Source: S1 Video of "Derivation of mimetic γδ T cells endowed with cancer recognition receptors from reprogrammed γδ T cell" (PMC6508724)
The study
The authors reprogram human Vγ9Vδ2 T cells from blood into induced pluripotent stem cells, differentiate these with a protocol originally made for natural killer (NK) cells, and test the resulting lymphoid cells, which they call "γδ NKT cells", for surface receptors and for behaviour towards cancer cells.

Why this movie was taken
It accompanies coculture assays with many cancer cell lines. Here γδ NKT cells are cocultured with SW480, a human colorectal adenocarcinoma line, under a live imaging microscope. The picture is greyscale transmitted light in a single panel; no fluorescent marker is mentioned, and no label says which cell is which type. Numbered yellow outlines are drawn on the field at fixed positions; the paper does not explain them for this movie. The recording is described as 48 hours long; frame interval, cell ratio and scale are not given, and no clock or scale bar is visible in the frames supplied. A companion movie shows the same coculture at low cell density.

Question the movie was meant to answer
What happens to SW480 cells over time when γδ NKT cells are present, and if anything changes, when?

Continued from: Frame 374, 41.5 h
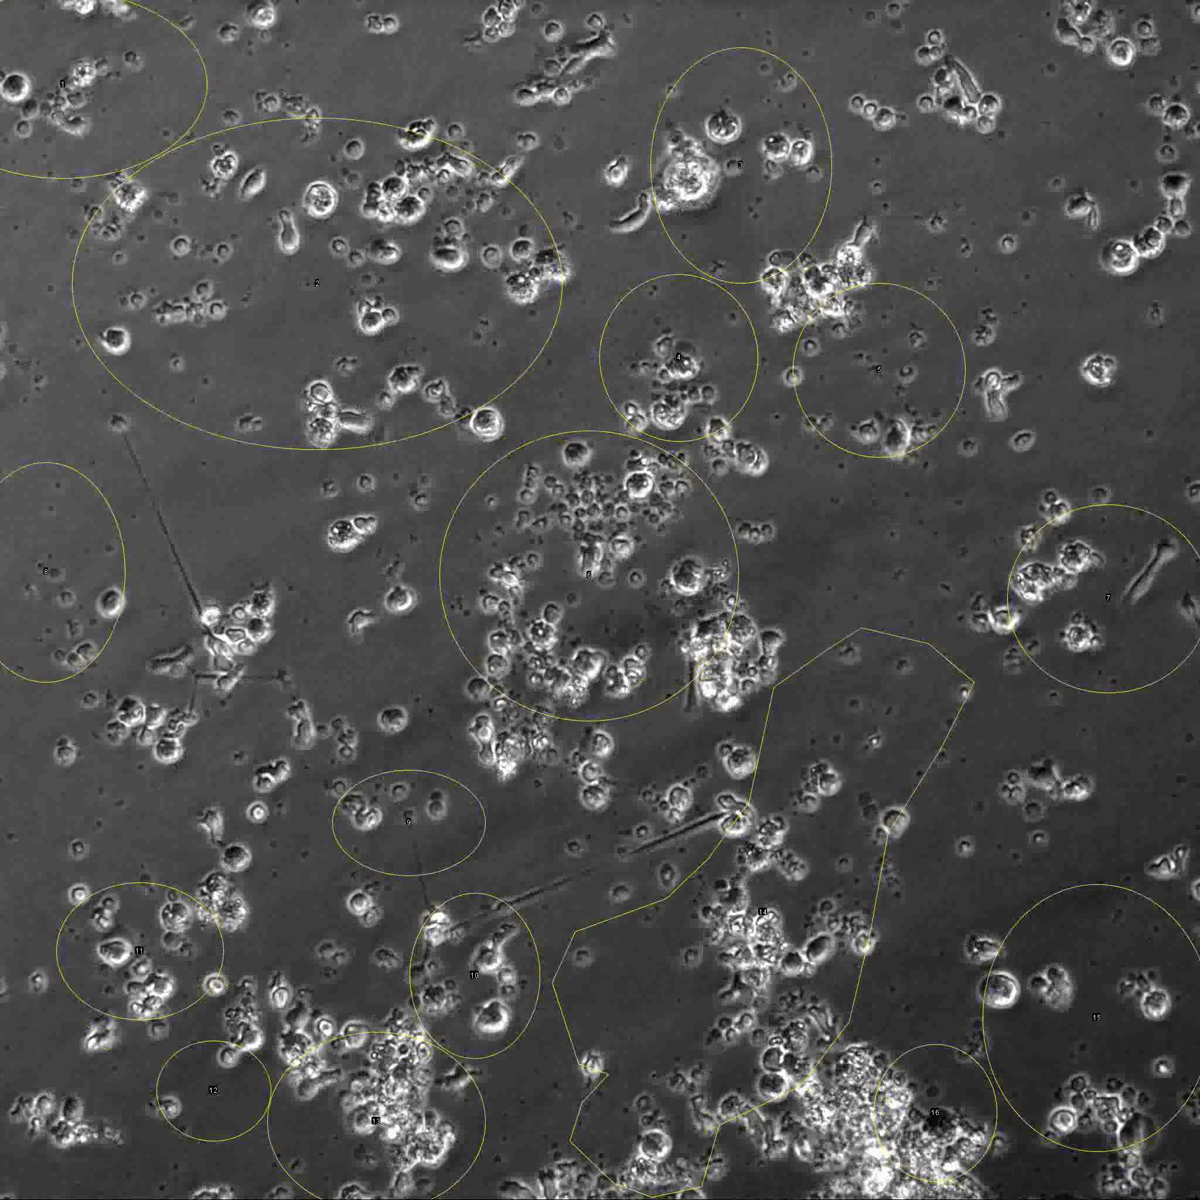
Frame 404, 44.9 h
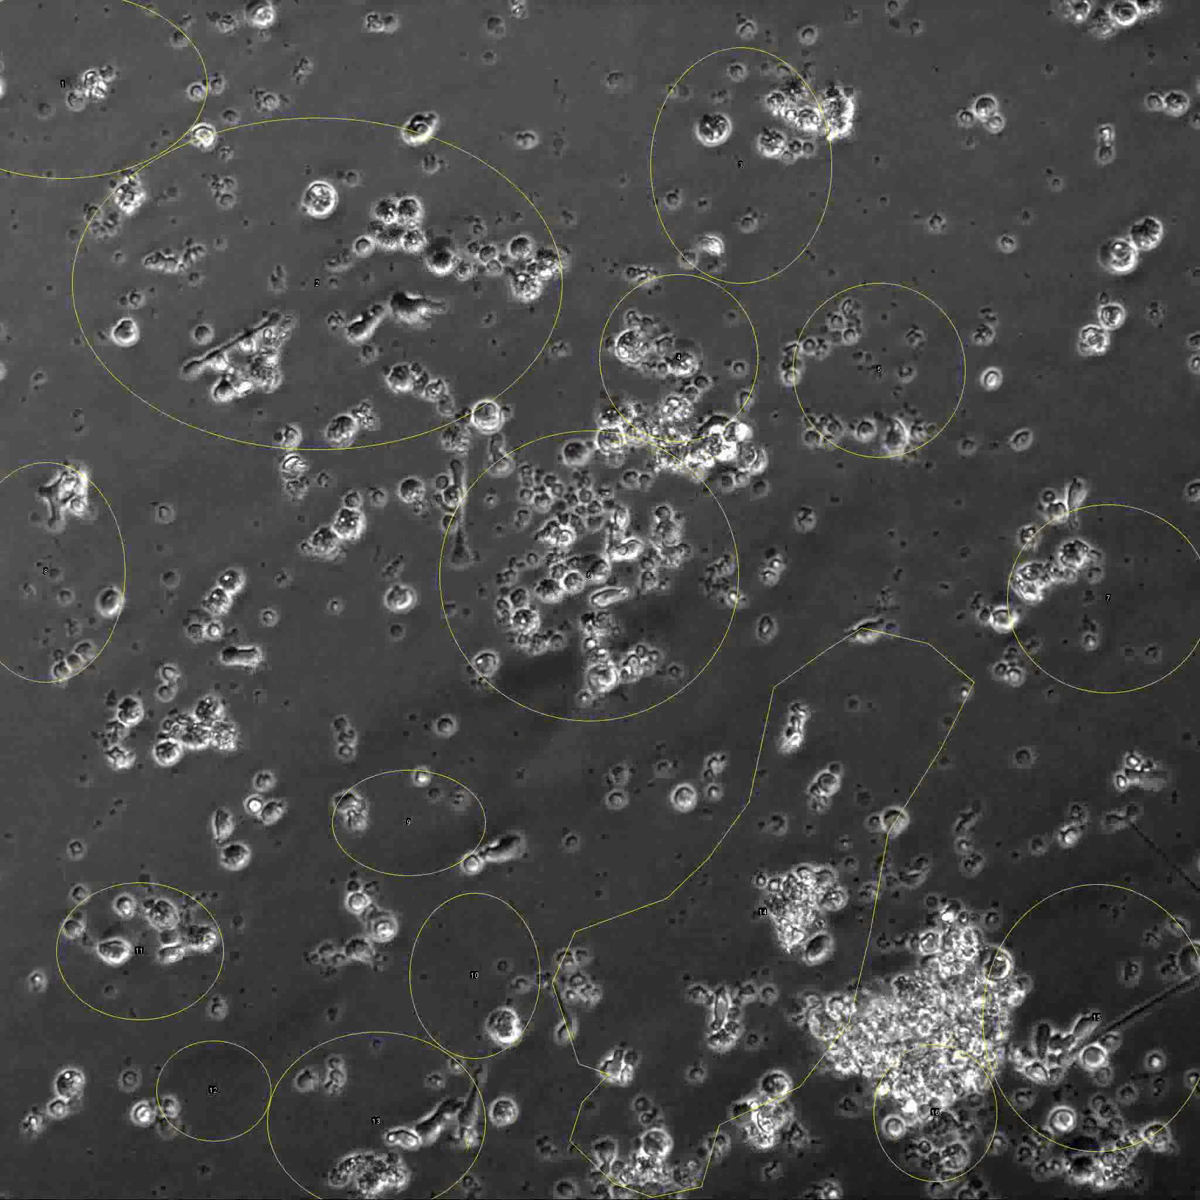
The roaming aggregates remain active and exchange material, even this late. The big mass at the bottom edge climbs into view between 43.2 and 43.8 h, supporting my guess that much of it lay outside the field, so its apparent growth is not evidence of proliferation. Over the same time, a loose chain in the lower island condenses and touches it by 43.8 h, then pulls away as a compact clump by 44.9 h. Nearby round cells hold still, so contraction and traction by probable γδ NKT cells, with reversible adhesion, explain this better than flow.

The lower-left aggregate leaves its island and then the view by about 44.3 h, while the central clump moves to that island's upper border. Cells gather again in the centre, so its emptying was temporary. The granular sphere reaches the top edge by 42.1 h and probably exits.

Shafts turn over between frames, some in open space without clumps, so tethers cannot explain all of them confidently. No SW480 island re-spreads.

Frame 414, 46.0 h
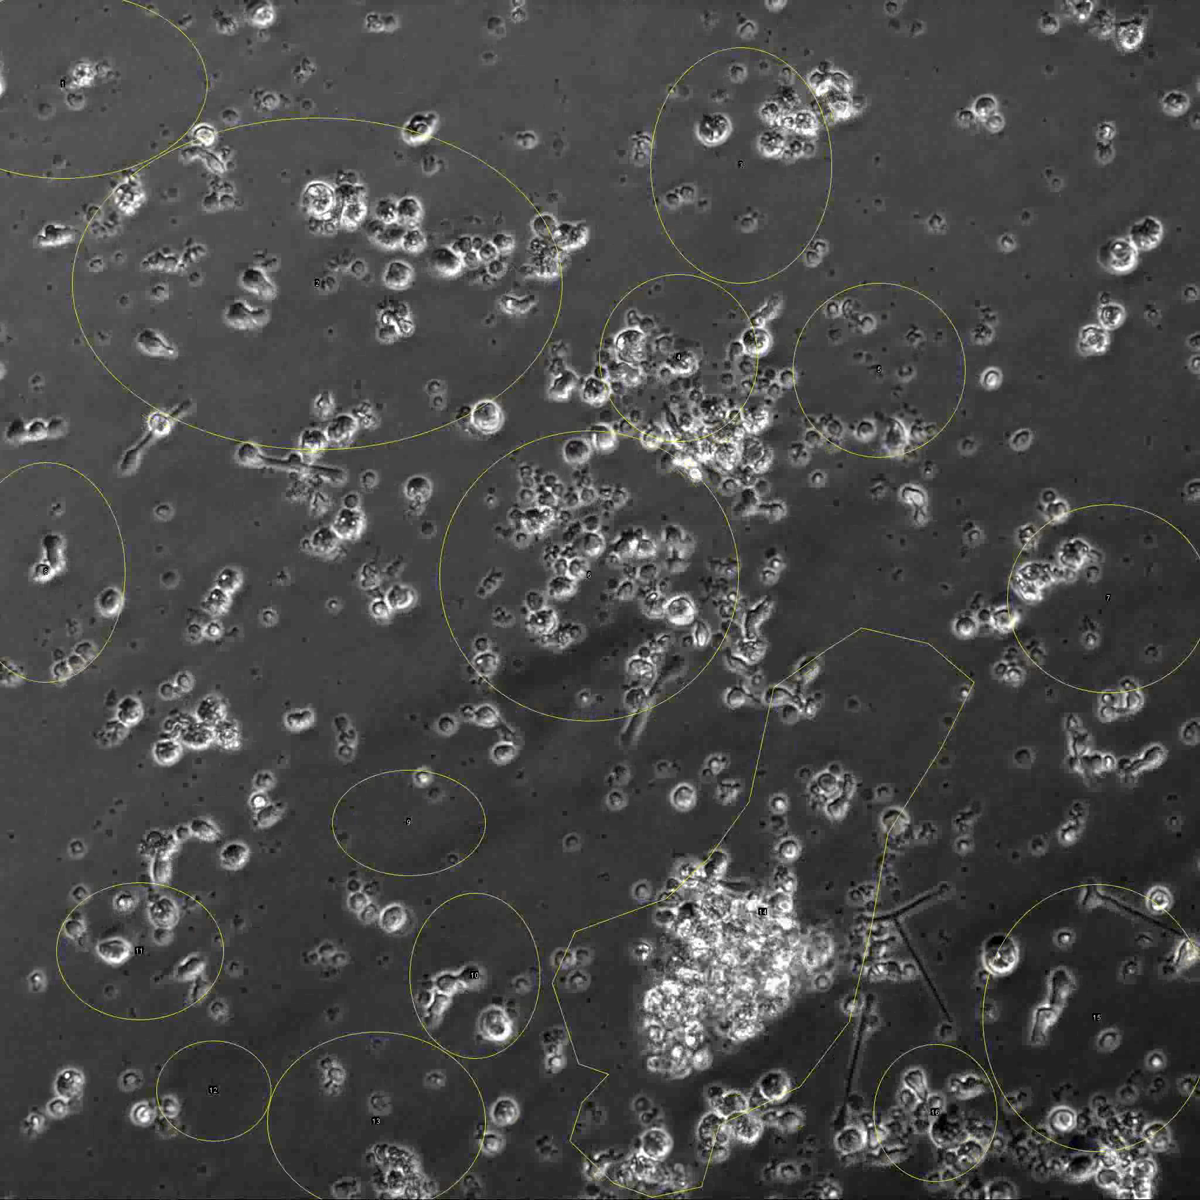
The roaming aggregates still move as units near the end of the recording. The largest dips toward the bottom edge by 45.2 h, then reverses and, between 45.4 and 45.7 h, enters the lower island. There it takes in the smaller clump that had pulled away earlier and had since loosened into elongated cells. A large round cell at its former edge stays behind. Contractile traction by probable γδ NKT cells with reversible adhesion fits this better than flow.

Some shafts now show a life cycle. At the former rosette site, a short elongated body lengthens from 44.9 to 45.4 h into a thin shaft, and is gone by 46.0 h; another right of the central island grows from 45.4 to 45.8 h, then disappears. Neither has a clump pulling it, so I leaned too far toward passive tethers: cells actively stretching, or paired cells separating, are likelier here.

No SW480 island re-spreads.

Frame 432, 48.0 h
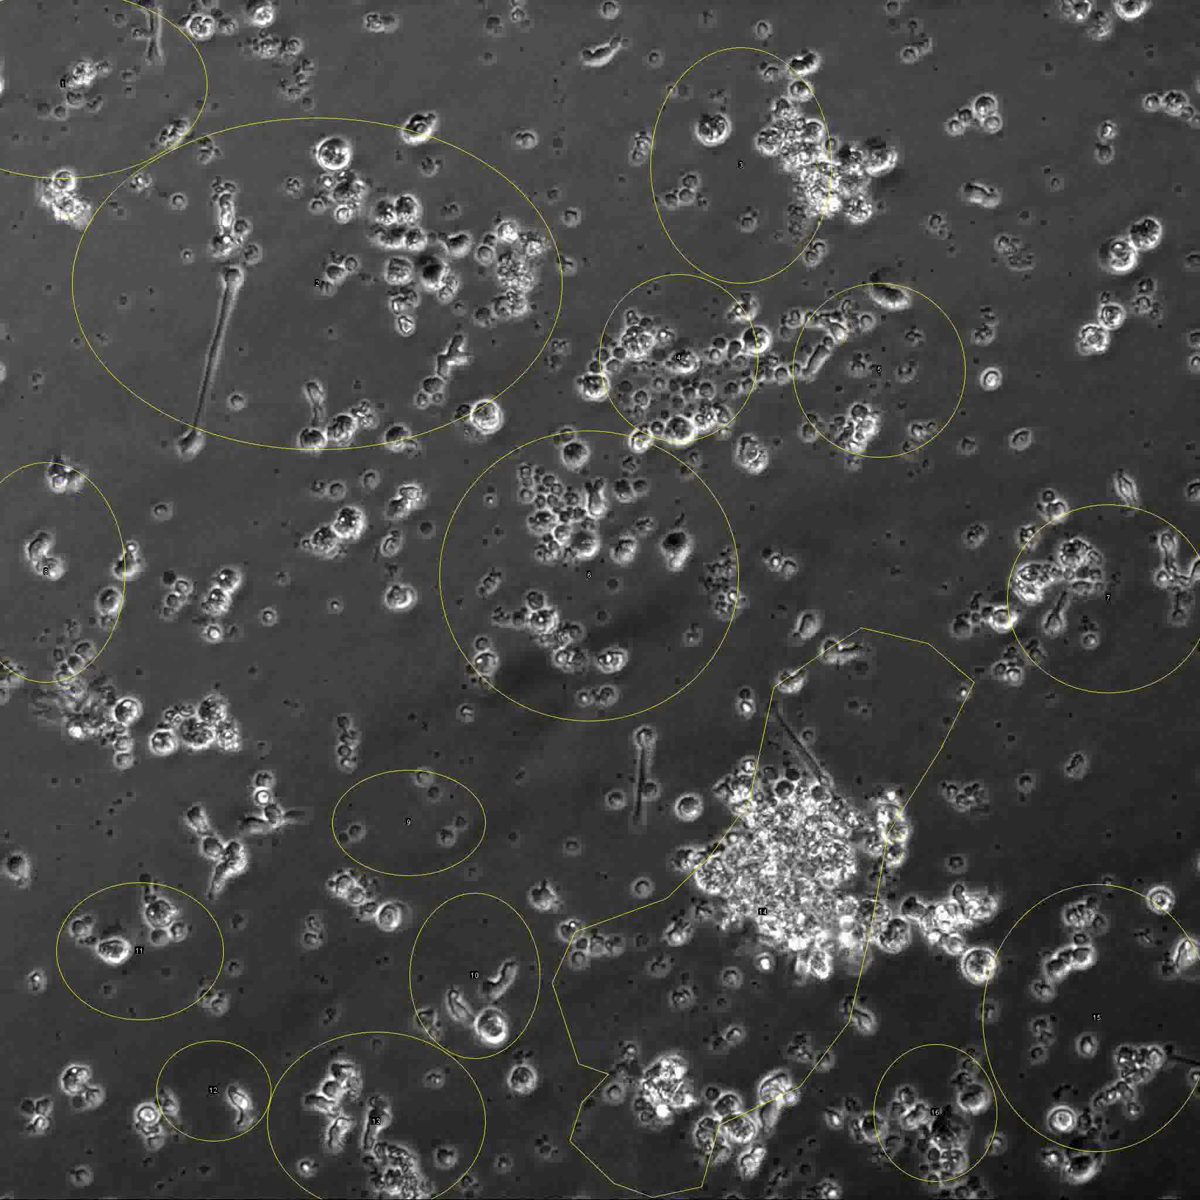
The system ends the recording with its clusters still motile and no SW480 island re-spread. The largest aggregate extends toward the lower island's right border by 46.3 h, pulls back by 46.7 h, then shifts up and right by 48.0 h. A clump that gathers below the far-right island by 46.7 h approaches and probably touches it at the end. Another leaves the small island above the centre, reaches its right-hand neighbour by 47.3 h and is gone by 48.0 h, perhaps into the enlarged cluster above. Large round cells barely shift, again favouring traction by probable γδ NKT cells.

One shaft joins the approaching clump to a distant cell, lengthens between 47.0 and 47.3 h and vanishes by 47.7 h. That supports a stretched tether, so tethers and elongating cells probably coexist.

Overall, SW480 attachment fails almost entirely within about 12 h, with one smooth remnant lasting to about 17 h and no visible recovery by 48 h. One tumour cell divided at about 9 h, and its daughters were lost within about two and a half hours. Lymphocyte killing fits, but needs a matched tumour-only control and a death marker to prove.

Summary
The system pairs adherent SW480 islands with probable γδ NKT cells, identified only by size and shape. Lymphocytes of this kind can recognise stress ligands and deliver perforin and granzymes. Here the tumour cells lose their grip on the dish and each other, round up and become granular, as apoptosis would predict. Islands start failing within the first hour. The flat upper island loses cells from about 1.5 h and its sheet tears after 3.9 h, and the flat pair breaks up around 6 h. In the rosette one cell dies by 2.6 h, another divides at about 9 h, and all members, including both daughters, have fragmented by about 11.5 h. A smooth remnant of the lower-right group lasts to about 17 h. Pale balloons on some bodies suggest loss of volume control. No SW480 island re-spreads afterwards.

From about 12 h the field becomes a population of roaming clusters that gather, fuse, split and reverse while nearby round cells barely move. This favours traction by motile lymphoid cells with reversible adhesion over flow, although one very quick leap at 19.3 h might include fluid motion. Clusters also mobilise loose material: the central granular carpet leaves its island at 37–39 h. A large aggregate remains at 48.0 h, so redistribution is clearer than digestion.

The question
The movie answers partly. With γδ NKT cells present, SW480 islands detach, round up and fragment, beginning within the first hour, mostly by 9 h and almost completely by about 12 h. Comparing 0.0 h with 11.8 h shows the loss of spread, joined cells; 23.2, 36.3 and 48.0 h show no visible recovery. The low-density companion movie is a useful comparison: one island there stays spread and joined for about 22 h, with cells rounding and dividing at about 12, 18 and 20 h, before it too breaks up. Imaging alone therefore does not rapidly kill SW480, and the staggered losses fit lymphocyte killing. Cause remains unproven: no single hit is resolved, cell identities are inferred, small cells touch rosette cells for hours before they fail, and there is no tumour-only control or death marker. Rounded cells can be dividing or living detached cells, so the killed fraction cannot be measured.

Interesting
1. Islands fail hours apart, and neighbours in one island differ: the rosette lost a cell by 2.6 h, yet another divided at about 9 h and its daughters then died within about two and a half hours. Survival may reflect when enough killers engage, or differing sensitivity. The stagger and the division are clear; their cause is uncertain. Label both cell types, add caspase and cell-cycle reporters, and relate contact number to time of death, with a tumour-only control.

2. Clusters fuse, part and carry passive cells, as at 28.5–29.1 h. One granular sphere, present from the start, was moved as cargo for over 40 h. Reversible lymphocyte adhesion could concentrate killers or keep them occupied with remains. I am confident of the movement, moderately confident that lymphocytes drive it, and unsure of its function. Block LFA-1 or ICAM-1, label each type, and run lymphocytes alone.

3. Long shafts appear and vanish, some linking clumps and some in open space; one at 48.0 h, inside the large upper-left outline, has swellings at both ends and spans about four rounded tumour cells. NK cells form membrane nanotubes to targets, but these are only 20–200 nm thick (PMC3480409), so the thicker shafts are more probably drawn-out cells or separating pairs. Similar two-ended shafts occur in the companion movie. Their turnover is clear but their origin is not. Use membrane, actin and nuclear labels with faster imaging.

